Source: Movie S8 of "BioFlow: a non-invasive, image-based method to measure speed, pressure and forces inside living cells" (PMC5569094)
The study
The authors film freely moving trophozoites of the parasite Entamoeba histolytica and use software that combines optical flow with a fluid model of the cell interior (viscous, incompressible) to estimate velocity, pressure and forces inside the cell.

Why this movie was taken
It gives two further example cells, one per row. No drug treatment beyond the label is stated. Grey is fluorescent Cytochalasin D (50 nM), which binds actin filaments and marks the actin bulk in the cytoplasm, not the outer membrane; spinning-disk confocal, apparently single-plane 2D. The three columns show the same cell with different computed overlays: a colour map of pressure (middle) and arrow fields (left and right). Panels are unlabelled; left is probably velocity and right probably force, judging from the order in the paper's figures. No colour key is shown, and some frames have no overlay. Scale bars 10 µm. Exposure was 50-100 ms per plane with no added delay; no clock is printed and playback speed is not stated.

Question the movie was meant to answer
How are the estimated velocity, pressure and force distributed inside each cell, and how do they change as it moves and changes shape?

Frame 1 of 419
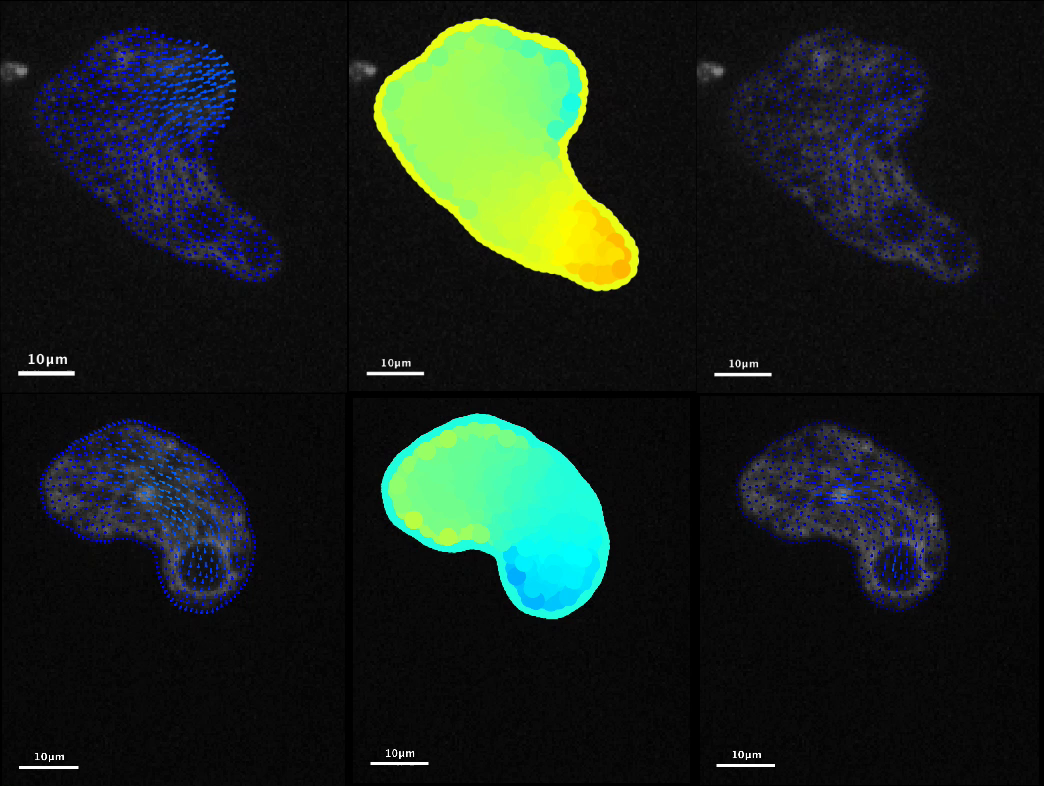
These are two *Entamoeba histolytica* trophozoites, amoebae that crawl by coupling a contractile actin-myosin cortex to a fluid cytoplasm. In other work on this parasite, crawling along glass relies on blebs and pseudopodia, and estimated pressure gradients along the cell help fill the growing protrusions (PMC11302856). The Cytochalasin D signal marks cytoplasmic actin, whose moving texture lets the software estimate flow and, through a viscous, incompressible model, pressure and force. The experiment asks where those quantities arise as a cell changes shape.

Both cells are already polarised. The upper-row cell has a broad body and a narrow extension; its fastest motion, in the probable velocity field, is confined to a bulge on one flank of the body. The pressure map puts that bulge and the narrow end at opposite extremes. If the map follows the usual scale, pressure is highest in the narrow end, probably a contracting rear, and lowest in the bulge, a likely new protrusion.

The lower-row cell is bent, and its pressure appears to fall from the broad end toward a rounded lobe holding a large actin-poor compartment, probably a vacuole, rimmed by actin signal. Its fastest motion runs through mid-body into that lobe, suggesting cytoplasm is moving along the gradient, though one frame cannot confirm direction.

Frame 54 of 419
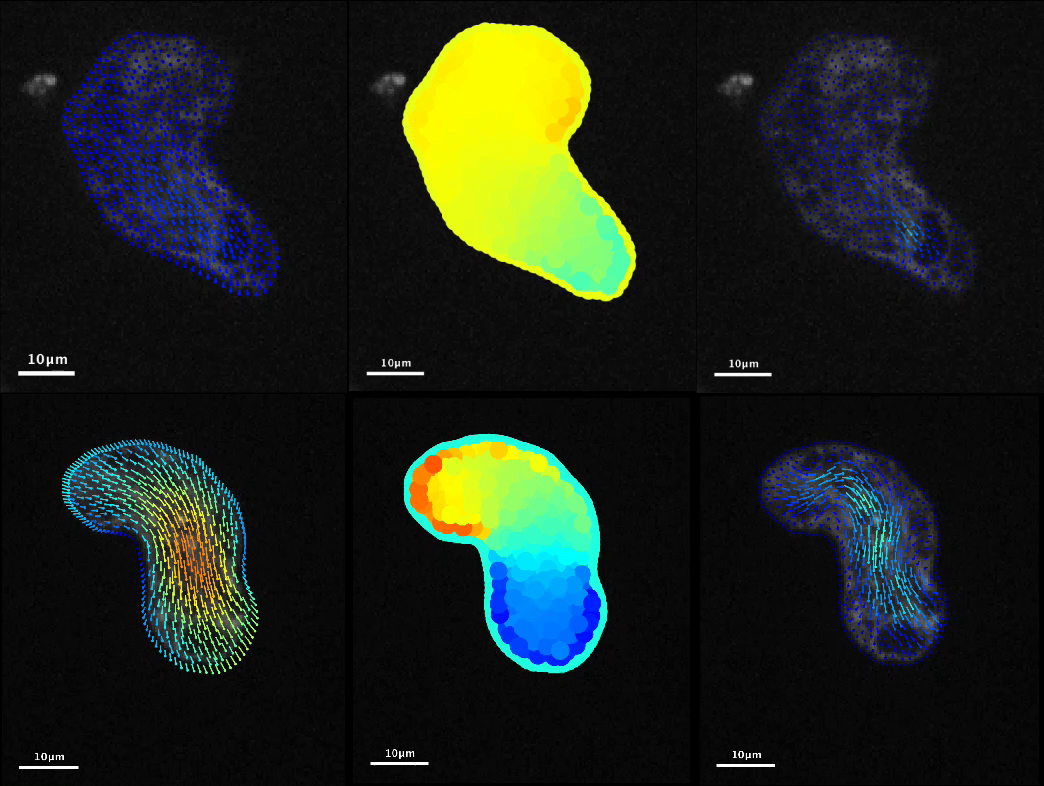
The lower cell has gone from a near pause to a burst of directed protrusion. Its pressure map flattens almost completely, then polarises steeply within a few tens of frames, as cytoplasm streams from the bent upper end into the lobe. The lobe lengthens by roughly 10 µm while the opposite end narrows and draws in by about 4 µm, confirming the direction proposed earlier. Flow is fastest along the axis of the connecting region and slower at its flanks, as expected for viscous fluid squeezed through a channel. The lobe tip reaches its top speed several frames before pressure and speed peak at the rear. Rear cortical contraction, a yielding cortex at the lobe, or both could drive this; the pressure map cannot decide, because it is computed from the flow itself.

The upper cell's bulge does grow at first, by about 2 µm within some twelve frames, and then stops. The gradient then reverses: the narrow end becomes the low-pressure side and advances slightly while the body's outer flank retracts by about 5 µm. The bulge was therefore a short-lived front, and the narrow end was not a lasting rear. The modest flow toward the narrow end peaks, then is already weakening.

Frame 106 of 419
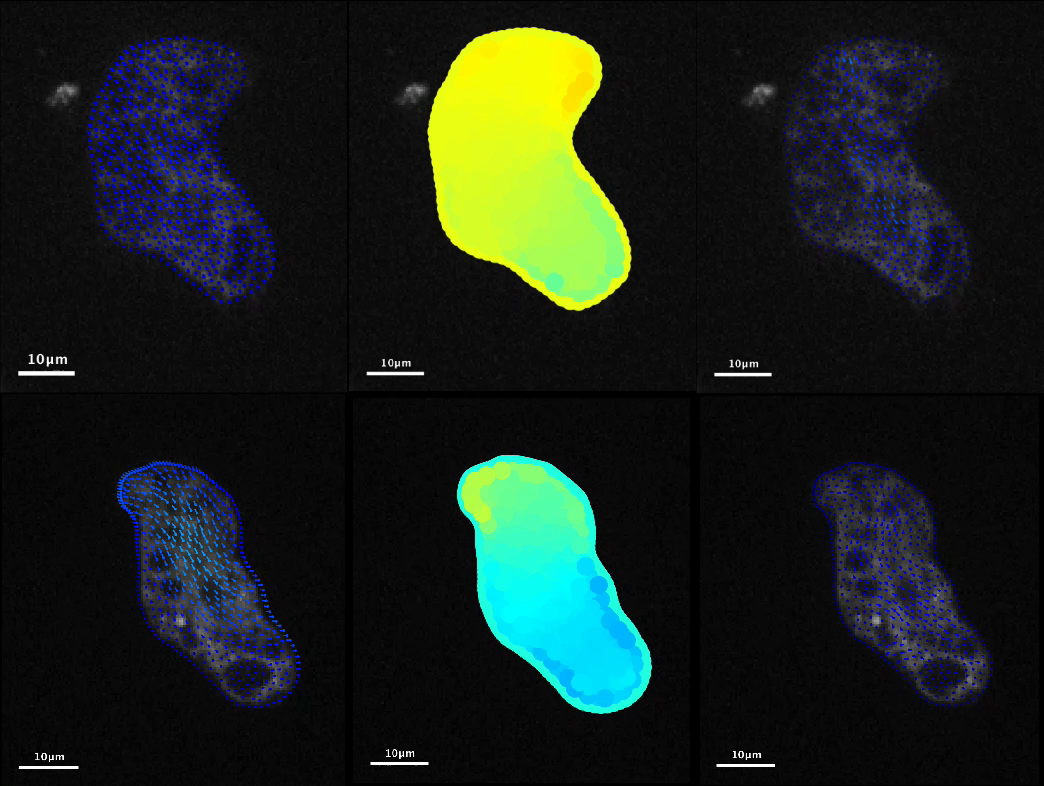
The lower cell keeps crawling, but in pulses rather than as one continuous stream. After the earlier burst its flow drops sharply and the pressure difference shrinks. A second, weaker surge then begins with the lobe tip moving fastest, spreads along the cell axis, and fades. Strong rear pressure is clearest after that tip acceleration, which hints that the front cortex yielded first and rear contraction followed, though sampling is coarse and pressure is inferred from flow. The front advances by roughly 10 µm and the rear draws in by a similar amount, so the cell straightens and truly translocates. Its actin-rimmed compartment, probably a vacuole, travels inside the leading lobe. By the end the front has nearly stalled while the rear half still streams forward, so cytoplasm probably spreads into the flank or out of plane.

The upper cell stays slow. Its outer flank retracts by about 4 µm and its narrow end broadens, consistent with gradual transfer of cytoplasm down a shallow, fluctuating gradient.

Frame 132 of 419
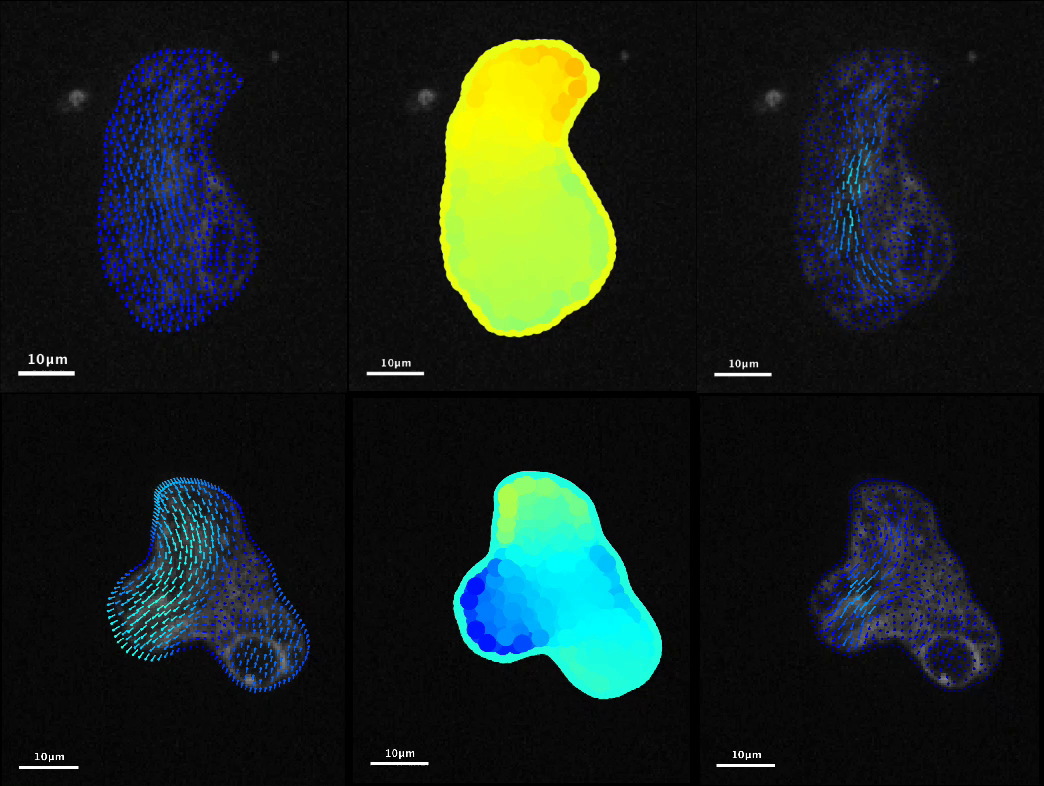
Both cells open a new front beside the old one. After a pause with almost flat pressure, the lower cell develops a small low-pressure patch on its flank before a clear bulge appears, and the bulge then grows to about 5 µm. The old rear is already streaming inward, at slightly raised pressure, when the patch appears, and the bulge speeds up only later, so this turn does not show the tip leading. Cytoplasm turns from the shrinking rear into this lobe, while the old vacuole-bearing lobe stalls and pulls back by about 3 µm. Local cortical weakening probably gave the pressurised cytoplasm an easier outlet, as in bleb-driven turning, though the map is derived from the flow and cannot show cause. Actin signal fills the lobe, so an actin-driven contribution remains possible.

The upper cell is no longer slow: it surges within about ten frames, peaks and largely subsides while the lower cell's lobe is still growing. Its cytoplasm pours down the outer flank, pushing out a broad front by roughly 10 µm beside the former narrow end, and most of that advance follows the velocity peak. The opposite tip now looks like the high-pressure rear. The probable force field peaks together with velocity, along the central stream.

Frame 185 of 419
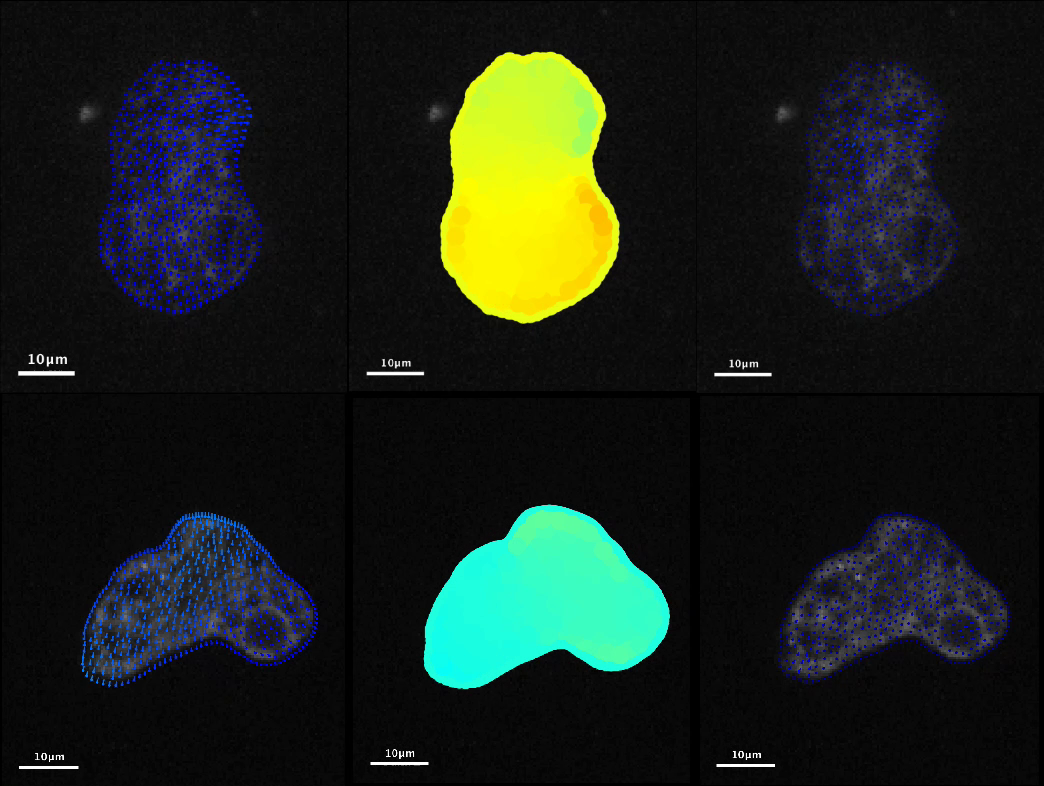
The lower cell commits to its new direction, and its former front becomes a second rear. The flank lobe that opened earlier advances by roughly 8 µm while the original rear draws in by almost 7 µm to a knob. The vacuole-bearing lobe also withdraws, carrying its compartment back by about 5 µm, and joins the higher-pressure side, so both old ends probably feed cytoplasm into the new front. Smaller actin-poor compartments, likely vesicles, now occupy that front. The estimated pressure drop falls sharply, partly recovers at the lobe tip, then nearly vanishes as the pulse runs down. The last frame shows moderate velocity across the front and old rear, but the frames just before it are almost still, so this is a one-frame flicker in the estimate rather than returning flow. The lobe's late advance is a slow creep that needs little pressure difference in the viscous model.

The upper cell's surge dies out and its pressure flattens before reversing. The broad front retracts by about 3 µm while the opposite end fattens along its inner flank by about 5 µm, so my "rear" there was only transient. The cell is probably alternating between competing fronts.

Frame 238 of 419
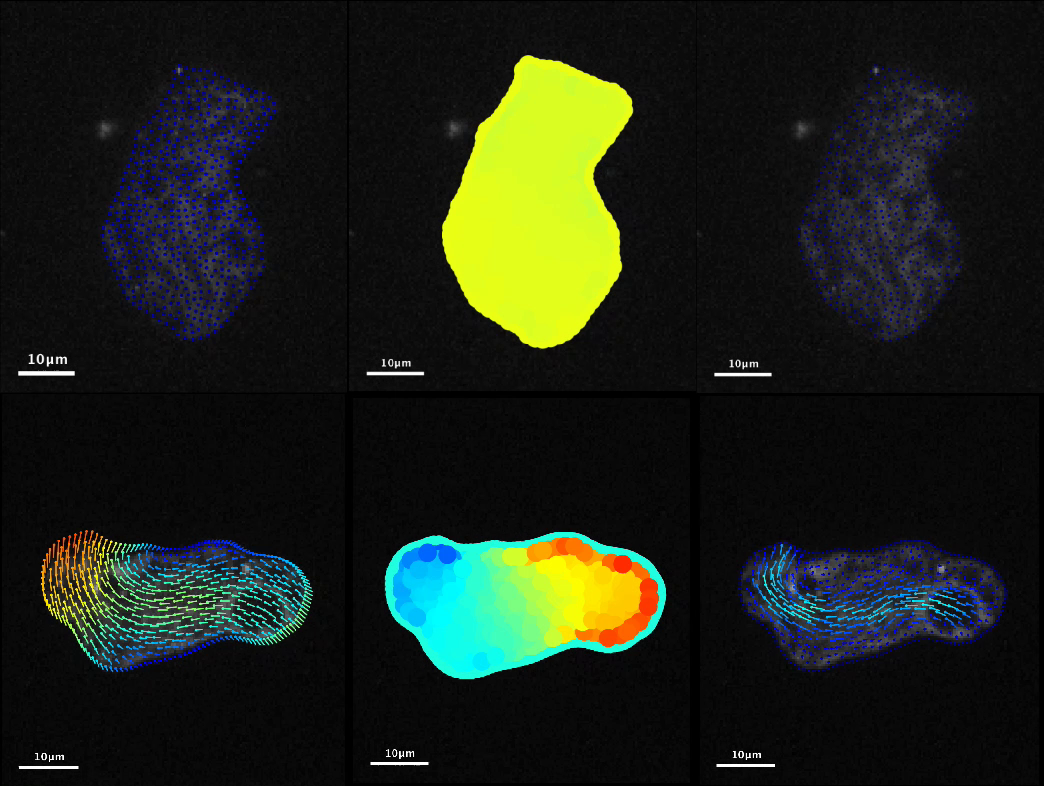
The lower cell rests, then repolarises through a new outlet at the edge of its current front. Flow and pressure differences stay small until a narrow tip starts to move, with the probable force confined to that tip. The lobe then advances by roughly 7-10 µm, the old rear knob flattens into the body, and a strong pressure gradient builds from the vacuole-bearing end. By the end, cytoplasm streams the length of the cell and curves into the new bulge, where motion is fastest. Here the tip moves first and strong rear pressure comes later, as in the earlier axial pulses but not in the flank turn, where the rear was already streaming. Local cortical yielding before a larger rear contraction fits, but pressure still comes from the flow.

The upper cell first extends its inner corner by almost 6 µm with little flow or pressure difference. A brief, strong surge then sends cytoplasm back into its broad front, peaking within a few frames. That front gains about 5 µm, nearly all of it after the estimated velocity peak, before flow and pressure fade. The opposite end narrows and turns angular, and the extended corner hardly withdraws, probably because substrate adhesions hold it. This supports alternating fronts.

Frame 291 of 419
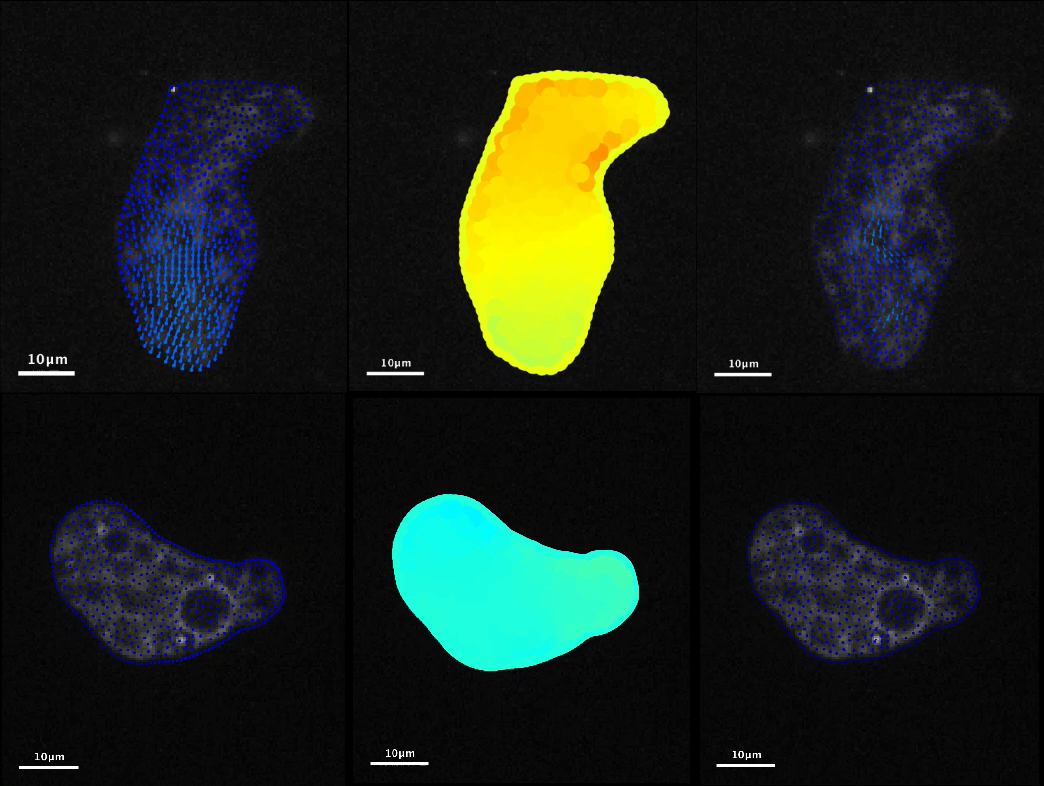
The lower cell finishes its pulse and settles into a polarised rest. The new bulge rounds out and rises by about 8 µm, most of it within the first fifteen frames; flow into it drops sharply over those frames and the pressure gradient fades more slowly. The rear draws in by roughly 4-5 µm to a knob, while the probable vacuole moves about 9 µm, ending in the neck ahead of it. The stream therefore carried it relative to the rear cortex. The broad front and knob persist with almost no flow, so the cell holds its shape without sustained streaming, probably through residual cortical tension.

The upper cell switches outlets. After a pause, low pressure first gathers at its inner corner, which extends about 7 µm into a hook. The gradient then reverses, and cytoplasm streams into the opposite end, which advances by about 5 µm as the body narrows. Flank contraction probably helps drive this. The hook remains extended but becomes the high-pressure side, again supporting competing fronts. Its growth weakens my earlier idea that adhesions simply pinned that corner.

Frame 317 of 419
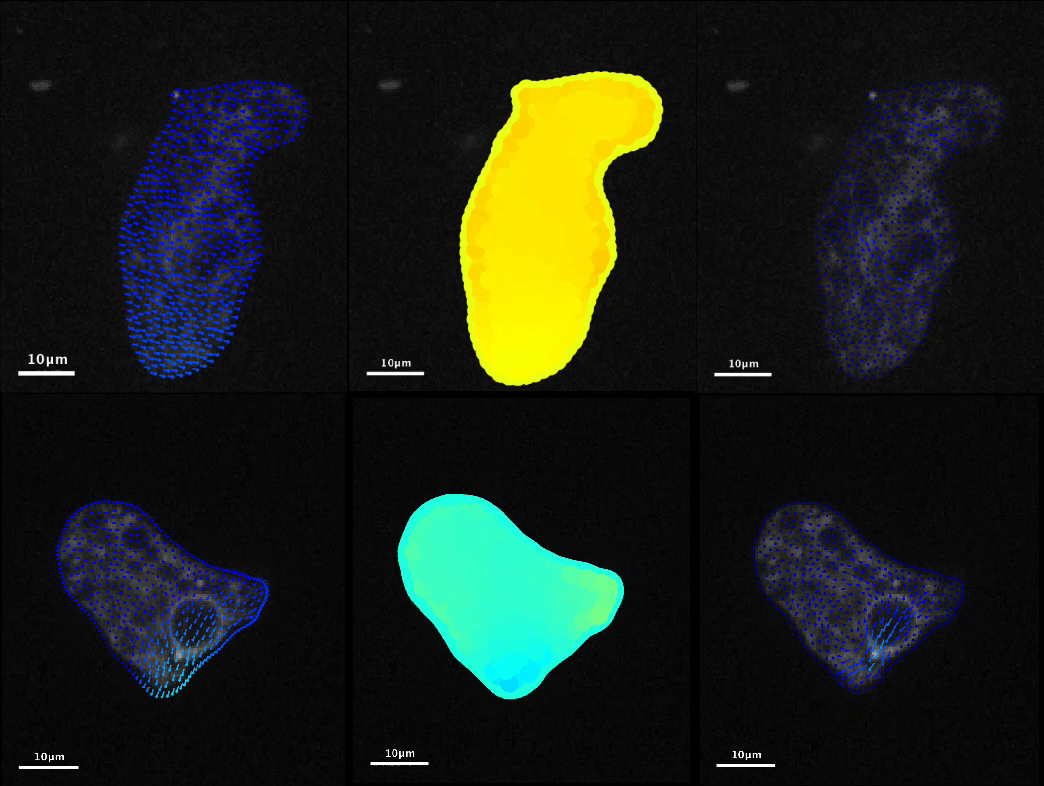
The lower cell leaves its polarised rest by opening another outlet, on the flank beside its vacuole. A faint low-pressure patch appears there within a couple of frames of the first outward movement. A brief, weak inflow pushes out a small bulge of about 1-2 µm, which then creeps outward with little flow; stronger but flickering inflow comes only near the end. The bulge gains about 5 µm in all, while the rear knob tapers and draws in by about 3 µm. The probable vacuole moves toward the new tip, and the probable force appears between them in these late frames. Local cortical yielding followed by faster inflow fits, but the knob was already mildly pressurised when the patch appeared, so this episode cannot separate front release from rear contraction. Flow inside the actin-poor vacuole is likely inferred from its rim.

The upper cell's stream fades before its pressure gradient flattens. Its leading end gains about 2 µm and broadens toward the outer flank, by up to 4 µm there, while the hook persists, slightly rounded. The late sideways motion is fairly uniform, so it needs little pressure difference; small whole-cell drift could contribute.

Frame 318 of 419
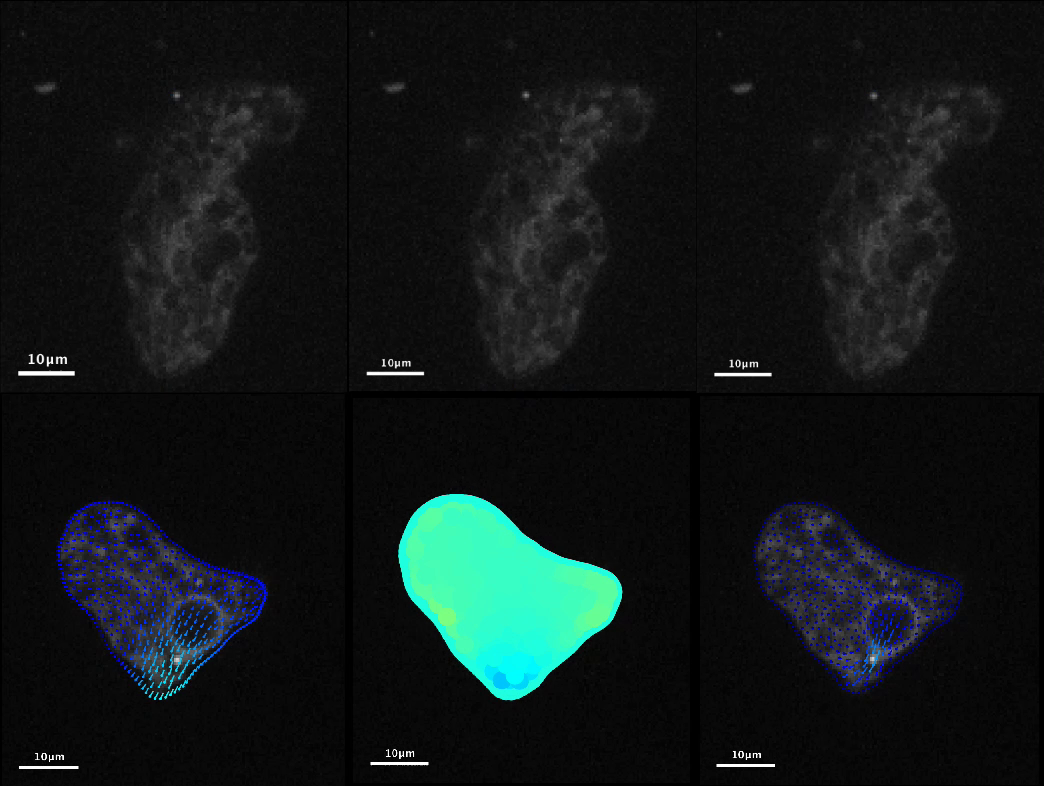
The lower cell is still feeding its new flank outlet, but this single step is too short to show whether the surge is strengthening. Estimated velocity rises around the bulge and toward its tip, which remains the low-pressure end, while the outline barely moves. The estimate was higher still two frames earlier and dropped in between, so the rise is within its frame-to-frame flicker, as is the slight pressure rise in the rest of the body. The probable force drops inside the vacuole yet stays high around a bright actin-rich spot between it and the tip. This supports my caution that vectors inside the actin-poor vacuole are unreliable.

The upper cell shows no clear shape change. Its overlays are absent, which reveals a heavily vacuolated interior: actin-rich cytoplasm forms a strand from the hook's neck into the body, bordering several actin-poor compartments, including a large one near the inner flank. Streaming cytoplasm must probably pass around these or carry them along, so a uniform viscous fluid is only an approximation. The missing overlay does not mean that flow stopped; it is probably the last image of this cell's sequence, with no following image from which to estimate motion.

